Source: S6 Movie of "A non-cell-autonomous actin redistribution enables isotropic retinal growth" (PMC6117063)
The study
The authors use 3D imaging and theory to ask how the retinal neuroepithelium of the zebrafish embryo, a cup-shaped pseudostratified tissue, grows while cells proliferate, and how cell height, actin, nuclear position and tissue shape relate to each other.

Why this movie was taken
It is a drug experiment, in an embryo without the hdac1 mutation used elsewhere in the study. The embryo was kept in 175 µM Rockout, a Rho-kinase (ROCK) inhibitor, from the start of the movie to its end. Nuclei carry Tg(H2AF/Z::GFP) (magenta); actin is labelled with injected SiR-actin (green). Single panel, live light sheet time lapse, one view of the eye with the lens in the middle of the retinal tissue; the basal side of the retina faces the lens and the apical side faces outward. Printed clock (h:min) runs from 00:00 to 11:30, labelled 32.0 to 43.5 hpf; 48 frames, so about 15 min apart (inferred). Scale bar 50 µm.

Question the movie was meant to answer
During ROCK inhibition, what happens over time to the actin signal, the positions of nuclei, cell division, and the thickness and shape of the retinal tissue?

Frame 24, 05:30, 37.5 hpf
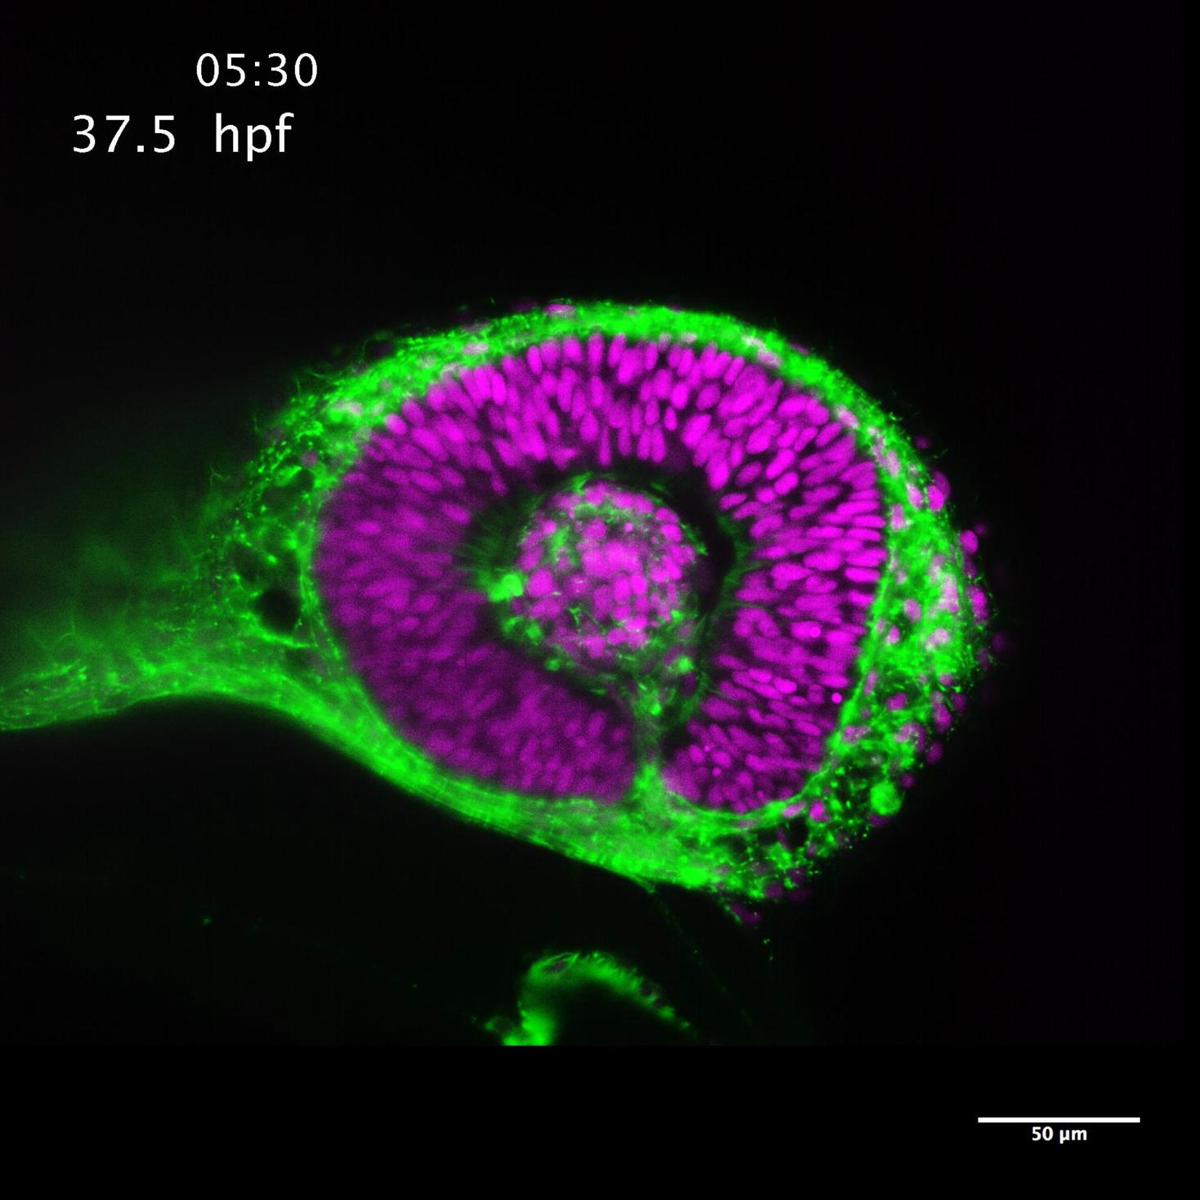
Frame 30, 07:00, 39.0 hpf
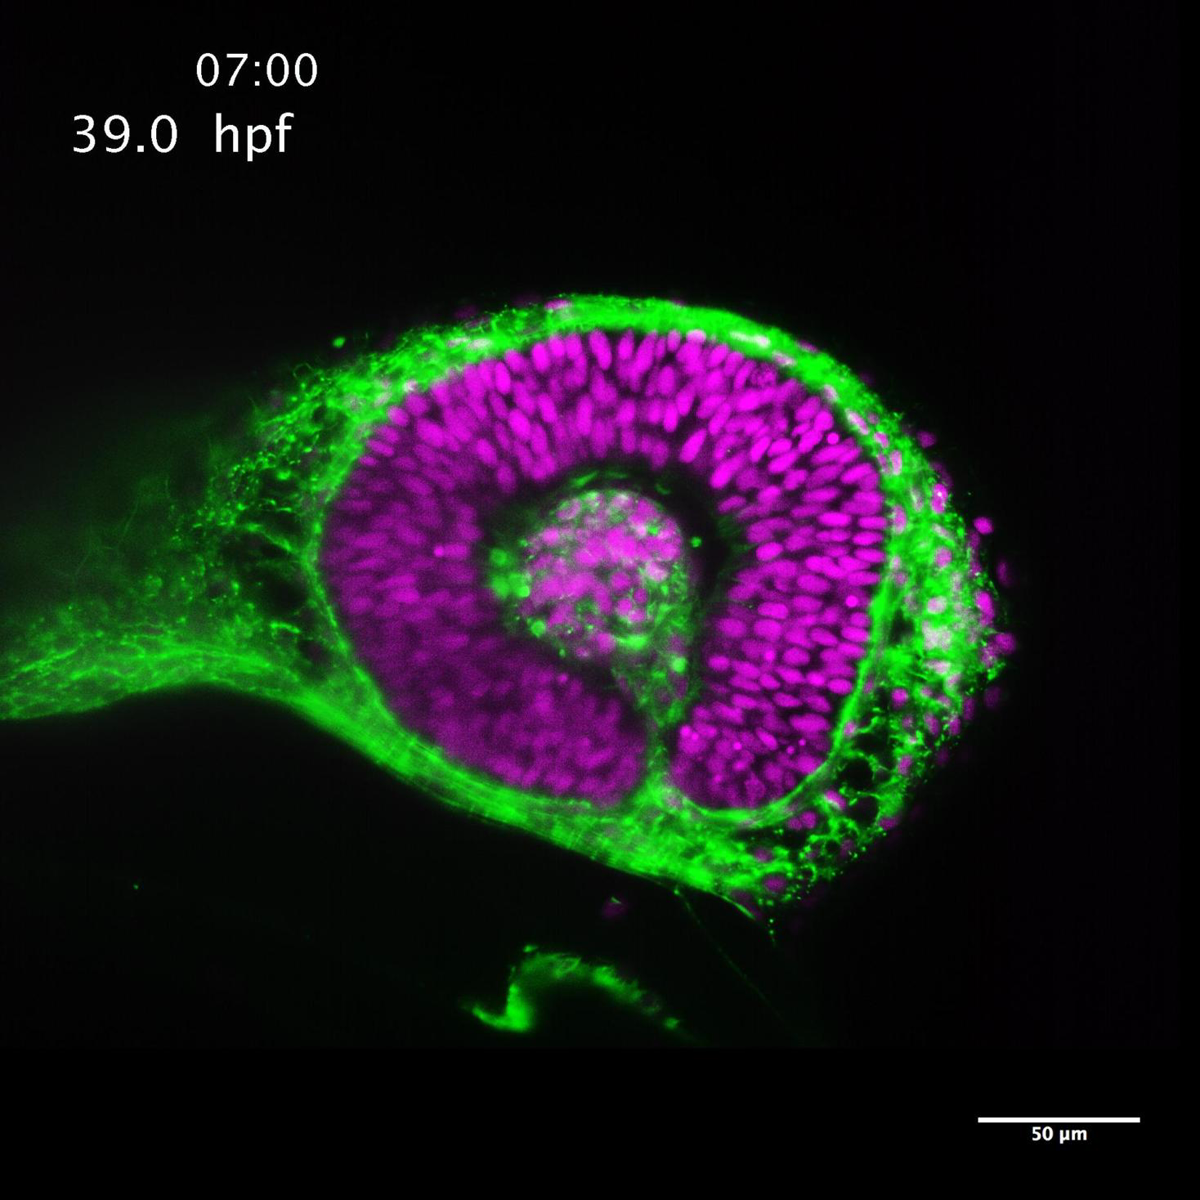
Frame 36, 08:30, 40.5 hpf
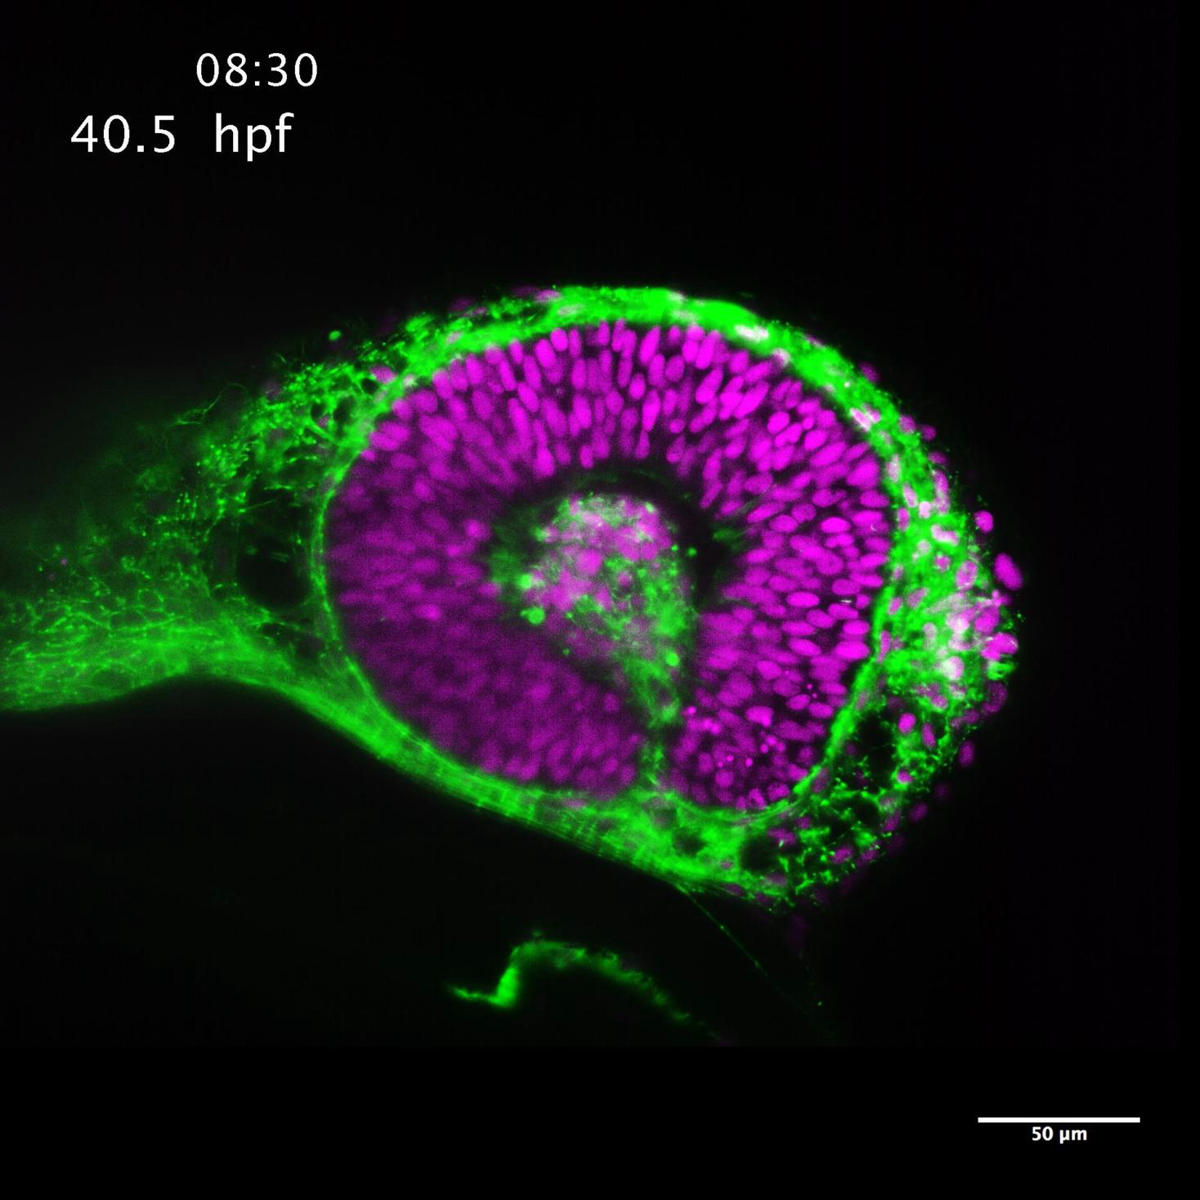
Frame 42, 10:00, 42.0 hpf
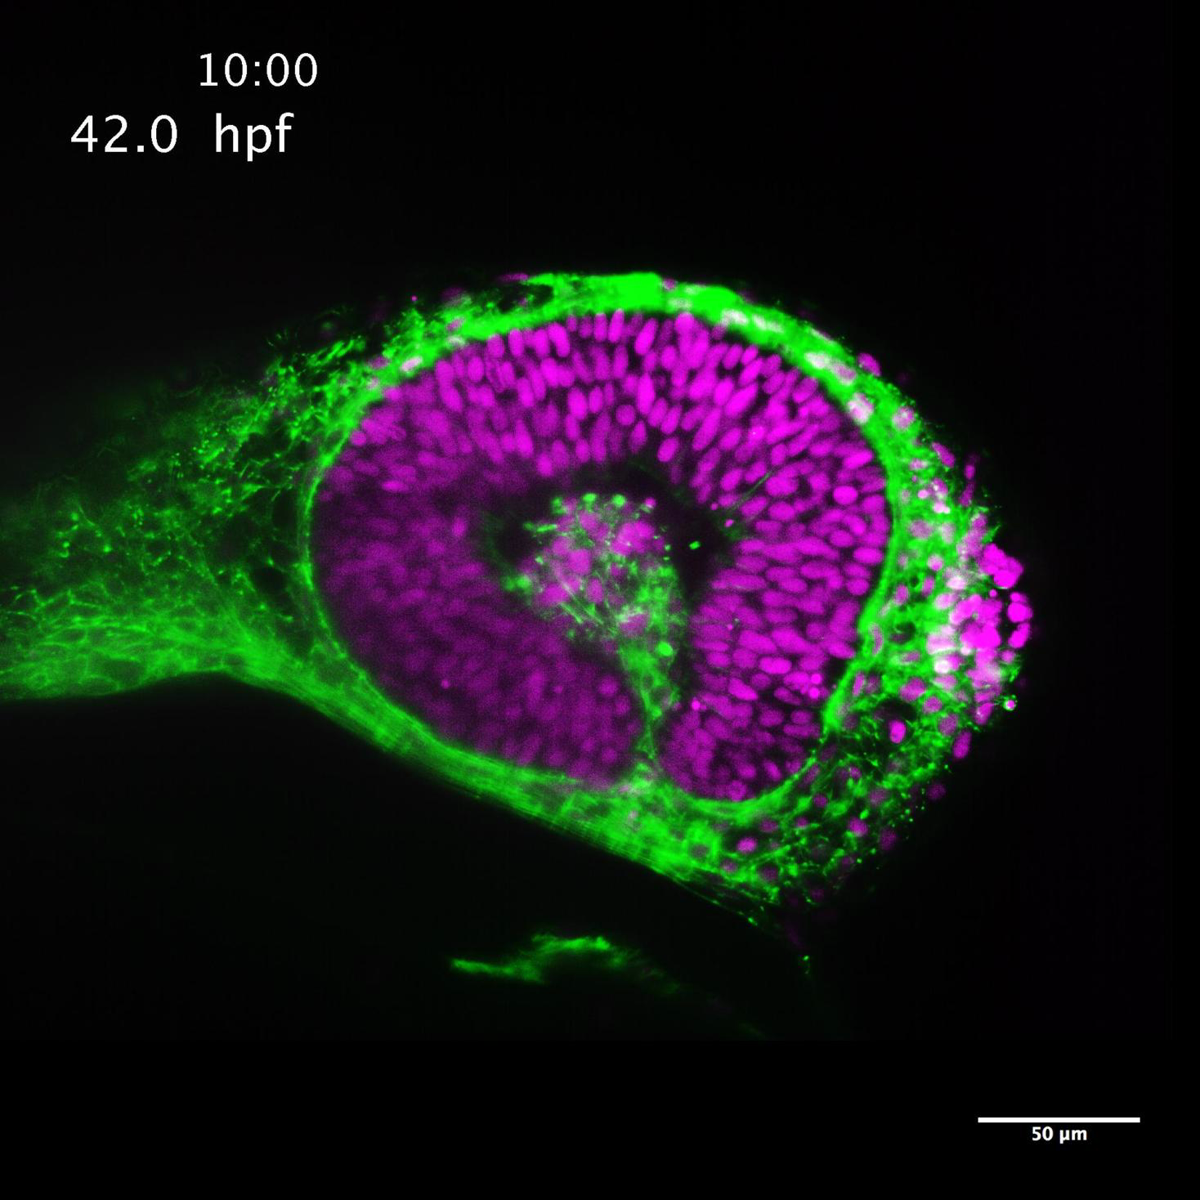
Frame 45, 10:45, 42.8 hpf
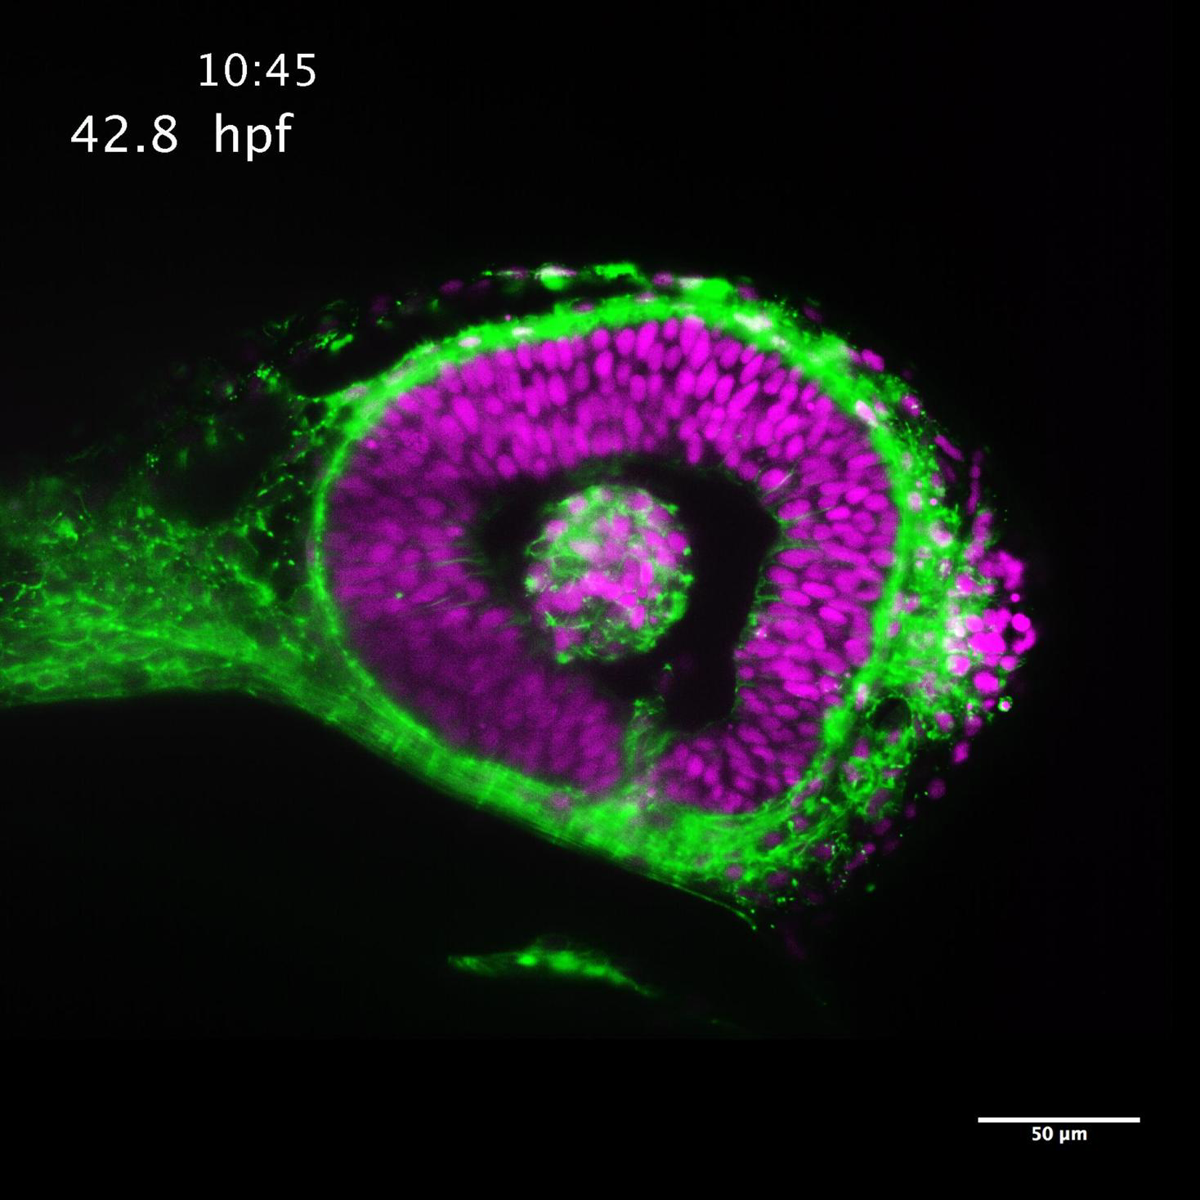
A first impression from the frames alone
Basal actin is lost on both flanks, but the head-facing flank seems to keep a nucleus-poor margin, which may uncouple actin loss from nuclear spread. Seen: head-facing radial SiR-actin stripes are clear to about 05:15, sparse at 05:45-06:00 and mostly gone by 06:45-07:00. At 08:30-10:00 a dim margin with few nuclei still seems to lie between the head-facing nuclei and the actin bodies beside the lens, whereas nuclei away from the head nearly touch the basal edge. Inference: if this margin is retinal tissue, losing the actin band does not by itself let nuclei in. Crowding, nuclear movement, cell-cycle state or early neuron birth may also be needed. The notes treat fading and filling as coupled, mostly from one flank. The margin could instead be vitreous space or an oblique cut.

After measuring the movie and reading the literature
Nucleus-poor strip still carries actin; no uncoupling shown
In one zebrafish eye treated with a Rho-kinase blocker, a strip with few nuclei lingers beside the lens on the upper head-facing side, but it shrinks, still carries actin signal and has a counterpart on the other side, so it does not show nuclei staying out after actin is lost.

The decisive test, a basal-surface label or resliced stack, cannot be run on this movie: it is one section of one embryo, and no other movie combines Rockout with nuclei. What follows is limited to that.

Before about 42 hpf the zebrafish retina keeps nuclei out of its actin-rich basal end, and the source paper uses Rockout to argue that the actin is the barrier. The first reader saw a head-side strip still empty of nuclei after its actin seemed gone.

The strip exists: 56 of 56 sampled rows on the upper head flank at frames 36-42. It is not held constant; its width falls from 21.0 to 7.4 um between frames 12 and 42.

Its actin signal is not lost. Just basal to the nuclei, green falls below 1.5 times the nuclear-zone level in 0 of 56 rows, with a median of 3.9 times. More gain shows stripes and diffuse green there. In 32 of 56 rows this green is separated from the lens by a dip, so it is not lens glow; in 24 that is not excluded. Every frame has been brightness-equalised, so fading in absolute terms cannot be judged.

Nor is it special to the head side. The upper away strip keeps a gap in 56 of 56 rows, partly vitreous, while the lower head strips have mostly filled (4 of 56 and 13 of 42 rows). The lower away strip, however, keeps a gap in 42 of 42, so I withdraw any simple upper-lower rule.

Nuclear and actin fronts advance together on both upper and middle head strips, and this survives removal of the slow trend (0.79 and 0.87). It is moderate in one away strip (0.48) and not significant in the other three of six. This is association; cause is untested.

One observation goes the other way. On the lower head flank at frames 12-20, 37 of 72 rows are nucleus-poor with low green. The area is dim and blurred, is outside the reported frames, and fills later, so it is a weak lead.

Geometry adds doubt: a dark pocket opens in the margin by frame 40, the image jumps at frames 43-44, and the lens outline changes.

The paper's own pictures already show the margin without comment: the fixed Rockout eye in Fig 4F has a dim green margin, broader toward the head, and Fig 6H at +12 h shows the pocket. Of the papers opened, none reports it by flank in the passages read. I judge the uncoupling claim unsupported. What is left is uneven filling in one embryo.

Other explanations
(1) Vitreous space or oblique cut only, no remnant tissue: about 17%. For: dark pocket, plane jump, irregular lens outline f23-42. Against: stripes and diffuse green between pocket and nuclei, 32 of 56 rows with a separate green peak.
(2) True uncoupling, nuclei held out after actin loss: about 8%. For: strip remains to f42; headL f12-20 shows nucleus-poor rows with low green (37 of 72), though there nuclei do fill later. Against: 0 of 56 low-green rows in the strip named, at the late frames named.
(3) Local limit on filling, such as lens debris, early neuron birth or low division: about 6%. For: paper reports few divisions (3 vs 78). Against: nothing here links division to this site; no neuron marker; untested.
Remaining 4%: other.

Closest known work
Nearest, opened: PMC6117063 (the source), same drug and same link between basal actin and nuclear exclusion; what it leaves out is any flank-by-flank or Rockout depth profile. PMC7538155 (opened): treats the exclusion zone as the basal boundary and shows basal nuclear shift when division is blocked with HU-AC; no ROCK inhibition in the passages read. PMC2791877 (opened): myosin inhibition removes persistent actin basal to nuclei and greatly reduces nuclear movement; different drugs. PMC5380436 (opened): Rockout lowers basal actin during earlier cup formation; no late filling. PMC12063663 (opened): cites the source, nothing relevant found. PMC6781452 could not be opened. Left as new: only a description of uneven filling in one embryo.

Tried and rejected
Polar sectors failed in wide-margin frames and mixed lens with retina; replaced by strips. Absolute brightness rejected because frame means are equalised. Nuclear sharpness as a focus index inconclusive. S7 heat-map decode only semi-quantitative. My earlier 'upper versus fissure half on both flanks' statement withdrawn: awayL keeps a margin in 42 of 42 rows. Raw front correlations are inflated by shared trends; detrended values are given. Widths include vitreous and actin-bright lens-side material, so they are not tissue widths. Positive control: the strip measure finds the early wide margin in 72 of 72 headU rows at f12-20 (median 23.1 um), and the low-green test does find low-green rows where they are visible (headL, 37 of 72).

